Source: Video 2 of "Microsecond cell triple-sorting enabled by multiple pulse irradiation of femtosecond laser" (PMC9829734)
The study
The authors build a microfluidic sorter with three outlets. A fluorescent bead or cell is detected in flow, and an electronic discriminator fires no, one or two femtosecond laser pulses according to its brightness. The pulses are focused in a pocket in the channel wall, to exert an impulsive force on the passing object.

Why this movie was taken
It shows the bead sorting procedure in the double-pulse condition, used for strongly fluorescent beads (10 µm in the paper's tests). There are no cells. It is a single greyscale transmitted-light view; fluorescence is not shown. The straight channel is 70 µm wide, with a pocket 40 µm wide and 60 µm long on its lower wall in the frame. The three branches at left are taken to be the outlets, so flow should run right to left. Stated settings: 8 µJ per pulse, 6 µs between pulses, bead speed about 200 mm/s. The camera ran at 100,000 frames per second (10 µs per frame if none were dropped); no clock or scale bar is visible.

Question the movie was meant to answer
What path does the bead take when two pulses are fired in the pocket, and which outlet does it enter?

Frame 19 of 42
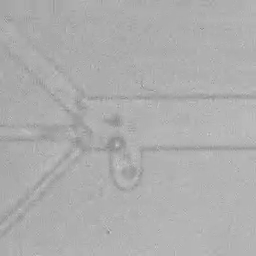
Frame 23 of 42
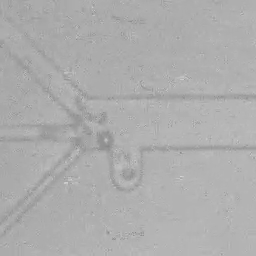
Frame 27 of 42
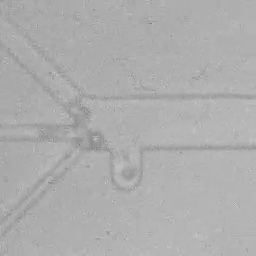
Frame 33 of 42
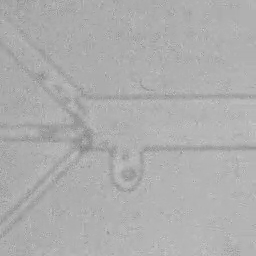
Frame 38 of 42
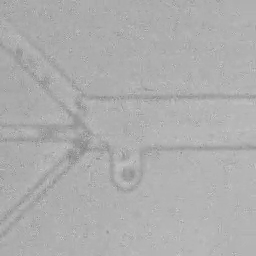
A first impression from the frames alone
One bead goes into the push; two, then three, objects come out. Seen: a single compact disc approaches in frames 1-14. A downstream tail appears by frames 18-20, two spots about 18 µm apart by 22-23, and a third fainter one by about 33. All travel up the same branch. Inference: the extras may be small gas bodies pinched off at the jet front, debris ejected from the pocket, or a bead doublet pulled apart. For cells, the same signature could mean fragments or pocket material contaminating the sorted fraction. Which spot is the bead is not known.

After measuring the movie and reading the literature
Laser-pushed bead leaves with two extra spots
In one movie, one bead hit by two laser-driven pushes is followed by three spots entering the same outlet, most likely the bead plus small gas bubbles made by the laser, though no test here could tell bubble from bead.

What is seen: in Movie S2 one bead goes in and three spots come out in the same outlet, in 1 of 1 double-pulse bead events. What is untested is what the extra spots are. No movie has pulses without a bead, and none shows fluorescence, so the tests that would decide cannot be run.

Before the pulses there is one round disc about 10 µm wide in 13 of 13 frames, with no companion detected in the average. A tail forms in frames 17-20, and by frames 21-24 there is a lead spot and a stretched pair. They become three lines of different speed in the branch. The reader's 18 µm spacing is right; the third body is present about ten frames earlier than stated. The cluster is 2.1-2.5 times as dark as the bead was, and empty positions give nearly nothing.

Gas bubbles are the best explanation, at about 70%. Cavitation collapse leaves small air bubbles, as the paper says. Its Fig. 3A shows one flung deep into the channel with no bead visible, and Fig. 4 shows small bodies beside pushed beads. In this movie the same pulses also make a ring and a pocket body.

Several measurements do not favour this. The three spots are dark to the centre, like the bead, while the ring bubble has a bright centre. They do not shrink, although about ten frames is too short to expect it. Lead and trailing spots are both as wide as the bead, and neither keeps its full darkness (0.68 and 0.66), so the bead cannot be named. The other double-pulse movie, S4, shows one elongated body in 8 of 8 frames, not separate spots. So three spots are seen in 1 of 2 double-pulse movies. In single-pulse S1 the bead stays one compact disc, but a weak dot lingers near the pocket. S3 is too faint.

A bead cluster pulled apart remains possible (about 18%), since 3 and 10 µm beads were mixed and some 3 µm beads reached Channel 3. Pocket debris is possible too.

The bubbles themselves are in the source paper. All six figures were viewed; supplementary figures could not be opened. The nearest other paper, PMC9643501, measured mean bubble lifetimes from 133 ms to 26 s in static media, longer than the source states. What remains is a small caution from one event: identify the bead in the outlet by fluorescence, and film pulses without a bead.

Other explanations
(1) Doublet or cluster (10 µm bead with 3 µm beads, or beads stacked along the optical axis) pulled apart, about 18%. For: bead-like dark centres and stable darkness; mixed 3 and 10 µm beads; 8% of Channel 3 output was 3 µm beads. Against: one round disc in 13 of 13 frames; three bodies needed; total darkness more than doubles, although stacked beads need not add in transmitted light.
(2) Debris from the pocket mouth, about 9%. For: dark spot there in frames 1-14. Against: a similar spot is present in frames 33-42, but shifted and possibly overlaid, so not decisive.
(3) Compression artefact, about 2%: separate lines of different speed over 10 frames speak against it.
(4) Bead fragmentation, about 1%: no support found.

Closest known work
PMC9829734 (source, opened) is the nearest: same device, bubbles in the channel and bodies beside beads. Left as new: only that three spots enter one outlet together in Movie S2. PMC9643501 (opened, passages): single femtosecond pulses in media leave gas bubbles under 10 µm, mainly dissolved air, near-random position, mean lifetimes 133-167 ms in PBS and PBS-glucose, 2 s in DMEM, 26 s with albumin; static, no sorter. PMC9117265 (opened, passages): spark-bubble sorter where buffer flow sweeps electrolytic microbubbles away; different bubble source. PMC4263672 (abstract from search only): interaction of bubbles from two fs pulses.

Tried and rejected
Noise was excluded by null apertures; compression ghosts are unlikely from the kymograph. A bright centre as a bubble test worked on the known ring but came out against bubbles for all three spots; the solid-looking pocket body, also laser-made, means this does not exclude them. A shrinkage test found no trend, uninformative over this short window. Darkness and width could not identify the bead. The debris test was confounded. My earlier statement that S1 'stays single' is narrowed: its bead does, but a weak second dot remains by the pocket. Middle-spot fits before frame 31 are unstable. Searches found no paper on bubbles sorted with the target in a femtosecond-pulse sorter; only the open subset was searched.

